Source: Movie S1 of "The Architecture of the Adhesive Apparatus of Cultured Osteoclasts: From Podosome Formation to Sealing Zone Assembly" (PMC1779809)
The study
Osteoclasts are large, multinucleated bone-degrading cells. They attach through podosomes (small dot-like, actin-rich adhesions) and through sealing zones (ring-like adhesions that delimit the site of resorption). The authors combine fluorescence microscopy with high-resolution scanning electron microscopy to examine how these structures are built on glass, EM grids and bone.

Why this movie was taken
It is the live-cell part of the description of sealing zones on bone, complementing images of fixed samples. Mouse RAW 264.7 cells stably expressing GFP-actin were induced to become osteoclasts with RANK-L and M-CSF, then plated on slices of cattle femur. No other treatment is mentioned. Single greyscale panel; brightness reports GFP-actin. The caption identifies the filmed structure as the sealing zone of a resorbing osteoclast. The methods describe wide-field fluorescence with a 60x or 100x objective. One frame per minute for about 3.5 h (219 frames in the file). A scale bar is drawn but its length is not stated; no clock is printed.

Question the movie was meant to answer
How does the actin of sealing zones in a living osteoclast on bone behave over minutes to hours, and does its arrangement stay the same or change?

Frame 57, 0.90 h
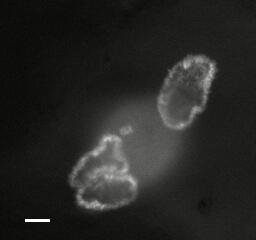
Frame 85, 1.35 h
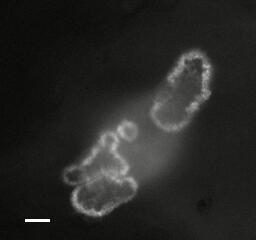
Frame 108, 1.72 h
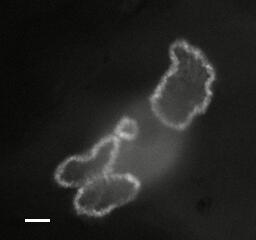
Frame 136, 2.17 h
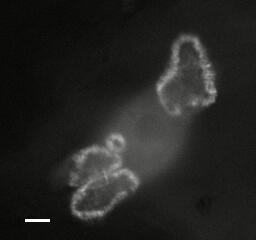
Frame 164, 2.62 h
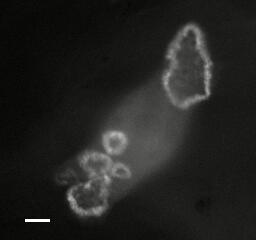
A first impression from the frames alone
Collapse cycling gives way to persistence in large rings and returns when a large ring fragments. Seen: up to about 0.5 h most separate rings fill and collapse every 5-10 min. After fusion, by 0.90 h, three large rings persist and only their walls, lobes and tips go on moving. The isolated small ring never fuses and keeps cycling. When the upper ring becomes two small rings by 2.81 h, both cycle again at about 6 min. Known: podosome units turn over within minutes, but that alone does not synchronise a whole ring. Inference: every stretch of wall may carry the same assembly-collapse cycle. A small ring would be short enough to collapse as one unit, while a large ring would desynchronise around its perimeter and survive. Counter-example: the large end ring also broke down at 0.66-0.75 h, so size alone does not protect. Age, location or attachment could matter too.

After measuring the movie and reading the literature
Small actin rings vanish; large ones lose pieces
In one bone-resorbing cell, small actin adhesion rings repeatedly disappeared almost whole within minutes, while larger rings usually lost and rebuilt only part of their wall; why is untested.

This is one cell, and the decisive test, size matched for age and position, cannot be made in it. Nor was a null run for the fact that a small ring caps how long a lost stretch can be.

What is seen is clear enough. Small adhesion rings grow from a spot, brighten or fill, collapse within minutes, and reappear near the same place. Neighbours do this out of step, so focus is not the cause. The recurrence is loose: means are 7.6, 6.6 and 10.2 min for three late rings, and one of the three fails a correlated-noise null. The isolated ring vanishes near frame 210 without returning.

Near-whole loss within three minutes falls with size: about 21 of 103 object-frames in the smallest late class, none of 271 in the two largest; the early part shows the same trend. This does not mean that large rings are safe. The end ring broke down twice before frame 57, too slowly for that criterion. Afterwards it alone of three large rings lasts to the end: the upper ring breaks up and the lower ring shrinks.

The claim that cycling returns on fragmentation needs correction. At the one site that can be followed, the left tip, the wall was already being lost and rebuilt while part of the large ring (9 troughs, mean 7.5 min) and went on afterwards (7 troughs, mean 6.3 min). At two other sites intervals shortened late, one of them in a ring that had not fragmented.

The proposed cause, patches of limited length, is inferred. Lost stretches reach 28-56 px across size classes while median perimeter spans 46-386 px. Against it, wall loss per length falls about twofold in the largest rings, and large walls show only broad 8-20 min power rather than the small-ring interval. Some wall is nearly permanent while lobes are labile, so pinning or maturation may contribute as much.

The source paper calls sealing zones highly dynamic, and its Fig 4B maps new, stable and lost wall in this cell. The nearest paper opened, PMC9255968, reports local rather than global synchrony of actin cores in human osteoclasts on bone, at shorter lengths and times. Left as new are the size dependence of near-whole collapse and the continuity of one labile lobe across separation. That is a modest, single-cell extension; adhesive islands of set size, or perimeter kymographs across many cells, would test it.

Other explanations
1. Maturation: rings stabilise with time, as the source states from earlier work. FOR: the end ring broke down twice before frame 57 and not after; large objects lose less wall late (0.125) than early (0.19-0.26). AGAINST: late small rings, including those left by an old large ring, still collapse; the upper ring broke up late. Age of each ring was not measured. Likelihood 0.4 as a substantial contributor.
2. Position or pinning to the bone, or leading versus trailing side. FOR: some wall positions are occupied almost always (up to 1.0) while lobes are labile; lower-left wall CV 0.12 against 0.59 at the left tip; the left site was unstable both as lobe and as ring. AGAINST: nothing decisive. Likelihood 0.5 as a contributor; not separable from size here.
3. Plain geometry: with independent local losses, long rings rarely lose everything. This is the statistical core of the favoured explanation and needs no size sensing. The null was not run. Likelihood 0.5 that nothing more is needed.
4. Excitable actin wave (spot, ring, filling, death, restart). FOR: the sequence is visible in early and isolated rings. AGAINST: rhythm weak; propagation and refractoriness untested at 1 frame/min. Likelihood 0.4; compatible with the others.
5. Focus, drift or bleaching artefact: below 0.05, since neighbours collapse out of step.

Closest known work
PMC9255968 (opened, passages), nearest. Same: in human sealing zones on bone, actin cores are synchronised locally in islets, not globally. Differs: about 0.7 µm and 7-100 s there; whole stretches of wall over minutes here; no ring-size comparison in the passages read.
PMC3230604 (opened, passages). Same: small rings fuse into a large stable one; stability and fragmentation depend on the substrate. Differs: no repeated whole collapse of small rings on bone in the passages read.
PMC5979552 (opened, passages and section 4.3-5). Same: proposes actin waves with fusion and fission, cites a wave length scale independent of cell size in Dictyostelium and unstable trailing segments. Differs: review, no measurement of ring collapse.
PMC10202956 (not opened; search extract): podosome oscillations and waves in immune cells.
Recalled only: an older study of sealing-ring size and lifetime versus surface roughness. Searches did not find it; it could remove much of the novelty.
Left as new: a measured fall of near-whole collapse with ring size, and one lobe that collapsed recurrently both as part of a large ring and as its own ring. One cell.

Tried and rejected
- Low-threshold filled-area traces missed visible collapses because of cell-body glow; replaced by a difference-of-Gaussians signal, which still showed no thresholded trough for the early left ring although frames 21-22 show one by eye.
- Whole-object occupancy counts an opened wall as loss of the whole interior; it gave high >50% loss (0.61) in the largest late class. Wall-pixel loss was used instead.
- Touching upper and lower rings are merged in the object tables, inflating sizes.
- Polar unwrapping of the end ring gave no single period.
- The disc at the end-ring right wall fails late because the ring moves off it.
- Scale-bar length is not given, so lengths stay in pixels.
- Not run: independent-patch null with perimeter capping; age- and position-matched comparison.

